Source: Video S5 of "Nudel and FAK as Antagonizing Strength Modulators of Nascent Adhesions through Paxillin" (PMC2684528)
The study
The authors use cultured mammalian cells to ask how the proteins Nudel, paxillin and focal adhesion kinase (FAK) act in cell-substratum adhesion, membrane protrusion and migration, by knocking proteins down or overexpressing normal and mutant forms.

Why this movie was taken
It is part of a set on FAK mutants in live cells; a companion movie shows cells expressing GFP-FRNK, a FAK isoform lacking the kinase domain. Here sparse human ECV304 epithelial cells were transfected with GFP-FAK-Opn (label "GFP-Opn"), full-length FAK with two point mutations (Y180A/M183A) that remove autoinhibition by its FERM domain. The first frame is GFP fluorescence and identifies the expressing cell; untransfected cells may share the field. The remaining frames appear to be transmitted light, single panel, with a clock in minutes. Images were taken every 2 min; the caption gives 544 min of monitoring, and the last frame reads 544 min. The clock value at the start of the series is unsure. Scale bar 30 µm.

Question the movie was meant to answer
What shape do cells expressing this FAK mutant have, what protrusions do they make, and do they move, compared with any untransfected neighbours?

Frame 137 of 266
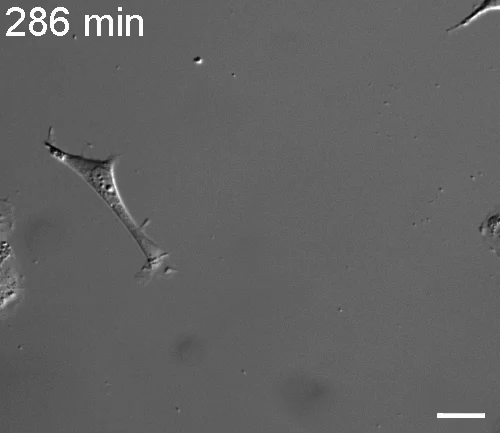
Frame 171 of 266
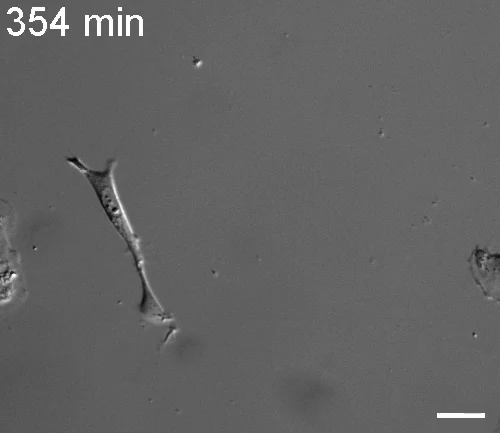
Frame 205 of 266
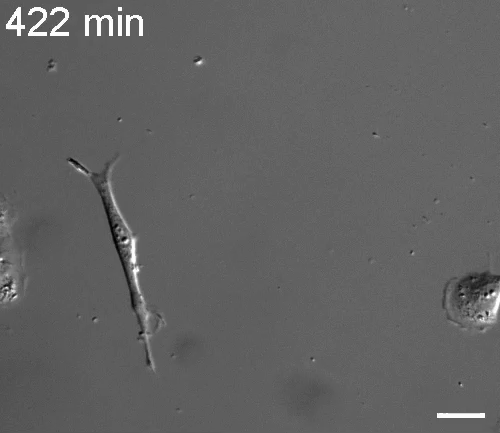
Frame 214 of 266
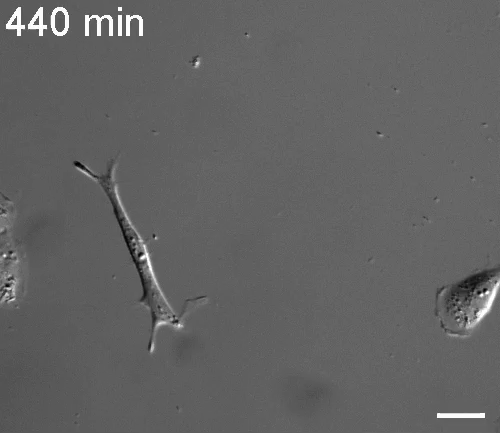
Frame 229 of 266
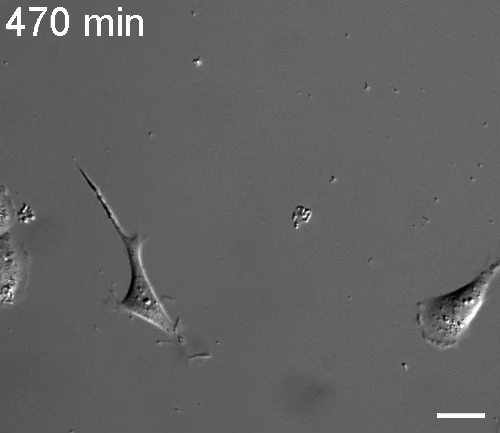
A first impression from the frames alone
A refractile remnant stays where the lost arm was anchored for more than four hours. Seen: the arm tip lies at this spot until at least 254–268 min. When the series resumes at 286 min, a small refractile body stands there and remains at or very near that place to the end, while most other specks come and go. Inference: the arm probably broke and left its adhesive tip behind, so adhesion at that tip outlasted the shaft. Known elsewhere: migrating cells can leave membrane and integrin on the substratum. The notes mention the remnant but not how long it lasts. Settled debris is the main alternative, because the break itself falls in an unrecorded gap.

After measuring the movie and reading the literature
Severed cell tip seems active for hours
In one movie, after a crawling cell carrying an overactive FAK lost a long arm, a body about 6 micrometres across stayed where the arm tip had been stuck and kept changing shape for over four hours, most likely a living cut-off piece of the cell.

One cell, one arm, one event: that is the whole count. The break was not recorded, and the body left behind was never imaged for GFP, membrane, actin or nucleus. What follows is read from transmitted light alone.

The FAK-Opn cell keeps one long arm stuck towards its former neighbour while its body moves off. Before a gap in the series the arm thins into beads. Just behind the tip, contrast falls from 79.5 to 13.4 over frames 130-136, while mid-shaft and tip stay visible. At 286 min the shaft is gone and a body about 6 µm across stands within a few pixels of the old tip. Background registration rules out a stage shift. The body is tracked in 130 of 130 frames to 544 min with steady area. The observation is confirmed.

The first reader saw a passive remnant. Enlarged frames show more: the outline keeps changing, with short projections on different sides. Its frame-to-frame change, 0.26, exceeds that of three size-matched specks in companion movies (0.05-0.11). Against this, four smaller specks in its own field score 0.29-0.50, probably because they are few-pixel objects, and one of them visibly changes orientation. No same-field, same-size control exists, and projections were not counted on debris. In the last hour the body shifts about 7 µm while two registered specks stay within half a pixel. A living cut-off piece of cytoplasm is the best reading, about 85%; inert wobble or debris is not excluded.

The tip adhesion probably outlasted the shaft at the break. Four hours of presence, however, is not four hours of one adhesion, because the piece reshapes and later moves. Whether it crawls or is dragged is untested.

It is not common here. Two other arm losses in this movie left nothing comparable, and sampled frames of five other movies show no free remnant. An untransfected cell in Video S6 ends with a swelling on a tether, so the mutant may not matter.

The passages read in the paper do not mention it, although Figure 6C shows it unlabelled at 288 and 544 min. The process is known: blebbisomes form when an attached part of a retracting cell is severed from its connecting tube (PMC11906356), and infected endothelial cells leave rear fragments that migrate for hours (PMC4063953). What remains new is only the setting and the short projections. Counting remnants per arm loss in FAK-Opn, wild-type FAK and control cells, with GFP and membrane dye and no gaps, would decide whether FAK matters.

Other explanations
1. Debris that settled in the gap; about 6%. For: debris drifts through, another speck settled near (370,88) at about frame 232 and changes orientation. Against: match to tip position and size, changing outline, three size-matched specks elsewhere are rigid.
2. Inert cell piece or vesicle wobbling on a tether; about 9%. For: the in-field speck that changes orientation shows wobble occurs; single projections cannot be followed reliably at 2 min and this resolution. Against: projections appear on different sides while area stays steady, and the body gradually shifts 7 µm. At about 6 µm it exceeds the 0.5-3 µm given for migrasomes.
3. Arm retracted whole and body unrelated: part of rival 1. Against: the shaft thins to near background beside a tip that stays bright.
4. Stage shift, splice or repeated frames; under 1%. Background registration across the gap within about 0.1 px; no duplicate frames.

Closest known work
Nearest: PMC11906356 (opened at passages), blebbisomes, 2025. Same: in DIC time-lapse, part of the cell stays attached to the substrate in a single retraction event, joined by a membrane nanotube, and is released when the tube is severed; active, no defined nucleus. Differs: average 10 µm and blebbing; here about 6 µm with short projections, one FAK-Opn ECV304 cell.
PMC4063953 (opened at passages), Bartonella-infected HUVECs: cells elongate, the thin connection to the attached rear breaks, and the fragment left behind migrates for a few hours and then halts. Differs: infection, repeated fragmentation.
PMC12540046 (opened in full): commentary on blebbisomes, activity up to 72 h.
PMC7842913 (abstract only): BepC and fragmentation. PMC11473597 (abstract only): migrasomes.
From memory, untested: Albrecht-Buehler 1980, autonomous movements of tiny cytoplasmic fragments; not found in a check.
Left as new: only the setting (a FAK-Opn cell) and the apparent lack of large blebs, in one event.

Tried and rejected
Stage drift as cause of the late displacement: rejected. Whole-region registration gave outliers in frames 181, 231, 256 and 266 when objects crossed the region, so small static patches were used. The frame-to-frame residual fails as a general sign of life: four small in-field specks score 0.29-0.50, at or above the body's 0.26; it is kept only against three size-matched specks from other movies. Similar free fragments in S1, S2, S3, S4, S6: none in sampled frames.

